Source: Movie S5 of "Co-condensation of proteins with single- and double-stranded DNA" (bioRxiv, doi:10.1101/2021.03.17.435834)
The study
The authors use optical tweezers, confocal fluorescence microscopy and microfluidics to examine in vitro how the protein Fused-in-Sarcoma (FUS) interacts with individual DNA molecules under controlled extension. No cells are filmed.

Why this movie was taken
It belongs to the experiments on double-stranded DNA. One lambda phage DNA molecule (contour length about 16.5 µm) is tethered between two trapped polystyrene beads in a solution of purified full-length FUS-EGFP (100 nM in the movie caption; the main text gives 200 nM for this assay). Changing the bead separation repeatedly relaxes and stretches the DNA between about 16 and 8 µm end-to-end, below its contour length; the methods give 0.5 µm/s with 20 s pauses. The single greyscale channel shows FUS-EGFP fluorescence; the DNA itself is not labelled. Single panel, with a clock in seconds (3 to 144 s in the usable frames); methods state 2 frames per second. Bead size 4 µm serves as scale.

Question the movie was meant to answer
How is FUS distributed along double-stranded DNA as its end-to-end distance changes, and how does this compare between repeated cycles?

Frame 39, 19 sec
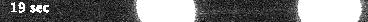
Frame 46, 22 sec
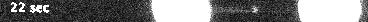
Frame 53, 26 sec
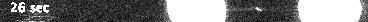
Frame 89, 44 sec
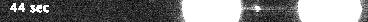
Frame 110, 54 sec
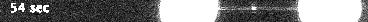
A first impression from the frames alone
One arm keeps its length while total extension falls and rises: the FUS cluster may hold the DNA at near-constant tension. Seen (read by eye off the sheets): from 22 s to 54 s the visible stationary-side arm stays at about the same length. Its variation is no larger than the wandering during the pause. Over the same time the visible bead gap drops by about a third and starts to recover, and the moving-bead arm takes nearly all of that change. Established: in force balance both arms carry the same tension, so bare DNA relaxing to low force should shorten both arms. Inference: a constant arm length implies roughly constant tension, as expected if FUS-DNA co-condensation reels in slack at a critical force. The bare-DNA value of about 0.1 pN in the notes would then be too low, and the passive arm would act as a force gauge inside the image. In cycle two this arm does shorten (about 100-108 s) before levelling, so the clamp is imperfect or starts later.

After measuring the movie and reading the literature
One DNA arm holds length beside FUS cluster
In one of the two slackening runs of a single FUS-coated DNA molecule, a FUS cluster took up DNA almost only from the moving-bead side and the other arm kept its length; the near-constant tension this suggests was already measured in the source paper, and because the fixed-side arm shortens in the other runs seen, its length alone is not a force gauge.

First, what could not be tested: no force trace or DNA label comes with this movie, so its tension is inferred.

When a FUS-coated DNA molecule is slackened between two beads, a FUS cluster forms and grows. The first reader noticed that in cycle 1 the arm between cluster and stationary bead hardly changes while the bead gap shrinks and begins to recover, and proposed that the cluster holds tension nearly constant.

The observation is real, in 1 of 2 relaxations. Tracking every frame gives a fixed-side arm of 42.5 px (0.1 µm per px) with SD 1.56 over frames 46-110, the same as in the pause (1.60). From frame 46 to 59 the gap loses 29 px and this arm about 1 px; a passive chain would have lost about 13. Synthetic spots confirm that the tracker would see such shortening. Against it, the arm loses about 4 px in the faint onset frames, and starting at frame 43 raises the slope from 0.03 to 0.13.

In cycle 2 the same arm shortens from 55.5 to 39.9 px. Leaving out onset frames, slopes are 0.03 (-0.08 to 0.14) and 0.36 (0.22-0.50); with them, the intervals overlap.

The tension idea is right in general, but it is the paper's own result. The abstract says dsDNA condensation occurs at constant tension, and Fig 6H plots trap force leaving the bare-DNA curve and going flat at 0.19 pN (50 nM) or 0.71 pN (200 nM). The reader's suspicion that the bare-DNA value is too low agrees with this.

What does not stand is using the arm as a force gauge. At fixed tension an arm's length reports how much DNA is left in it, and the cluster may draw from either side. In Fig 6E, apparently another molecule, the fixed-side arm collapses while the moving-side arm keeps its length in both cycles; in Fig S5B both shorten (by eye). Those molecules come from a condition with flat average force, though no force trace is shown for them individually. A constant arm most simply means that, in this relaxation, DNA came mainly from the moving side.

Why is untested. FUS is denser on that side, but also in cycle 2, where the split differs. Arms were dim in frames 36-55, cluster pixels were clipped in most frames, and the authors warn that later cycles appear mechanically altered. The arm-by-arm split was not found in the papers read, but it rests on one tracked molecule and two figure panels. The finding is a correct but indirect sign of a published result.

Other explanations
1. Falling tension offset by DNA passing through the cluster into the fixed-side arm (sliding): not excluded by arm lengths; the paper's flat average force argues against it. About 12%.
2. Inert cluster on passively relaxing bare DNA: predicts 54.8 to 41.5 px; observed 54.0, and the tracker recovers proportional motion when it is injected. Rejected for cycle 1; under 3%.
3. Out-of-plane bowing or focus error: arms dim in frames 36-55 (fixed-side line density 75-127, against 264-280 for DNA before and 197-230 for the arm later), so projected arm length may be an underestimate. About 10% that it matters; no z information to test it.
4. Tracking, drift or bead-edge artefact: steady fixed bead and spot-injection control. Rejected.
Why one-sided (untested): FUS is denser on the moving side (403-446 against 337-376 in frames 137-175; 152 against 75 in early relaxation). Against this: the gradient has the same sign in cycle 2, where the fixed side gives more; illumination is uncontrolled. Chance partition is as likely.

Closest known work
Nearest: the source preprint 10.1101/2021.03.17.435834 (opened), where constant tension is measured directly. Left as new: only the arm-by-arm split of uptake, in one molecule plus two figure panels.
PMC9271091, Sox2-DNA co-condensates (opened, passages): discusses a critical force below which a condensate pulls DNA in, forces to 7 pN; another protein.
PMC12725741, simulation of sequence-dependent co-condensation (opened, passages): sequence heterogeneity dictates condensate position and capillary force; cites FoxA1 forces of about 0.2 pN. Not FUS; no arm-by-arm comparison in the passages read.
PMC13168374, ComEA (opened, passages): DNA condensed until sub-pN tension; bridging oligomers.
PMC7932698, HP1 (opened, passages): stretch-relax cycles with confocal imaging; resistance to high force and strain memory.
The FoxA1 study (Quail et al.), cited by the source, did not come up in the search and was not read.

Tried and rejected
An unconstrained brightest-column tracker jumped to bead glow in weak frames; replaced by a local one, tested by spot injection. Simple bootstrap intervals ignored frame-to-frame correlation and were too narrow; replaced by block bootstrap, which made the early restretch slope no longer distinct from zero. Vertical jitter as a tension gauge: SD 0.67 px in hold 1, 0.61 in hold 2, 0.70 in relaxation, but each spot spans several slow scan lines, so not converted to force. Arm line density as a contour gauge: coverage still rising in cycle 1 (264-280 to 387 when stretched) and arms dim in frames 36-55, so it cannot test tension. Cluster brightness as an uptake measure: clipped in most frames. S4 and S6: different geometry.

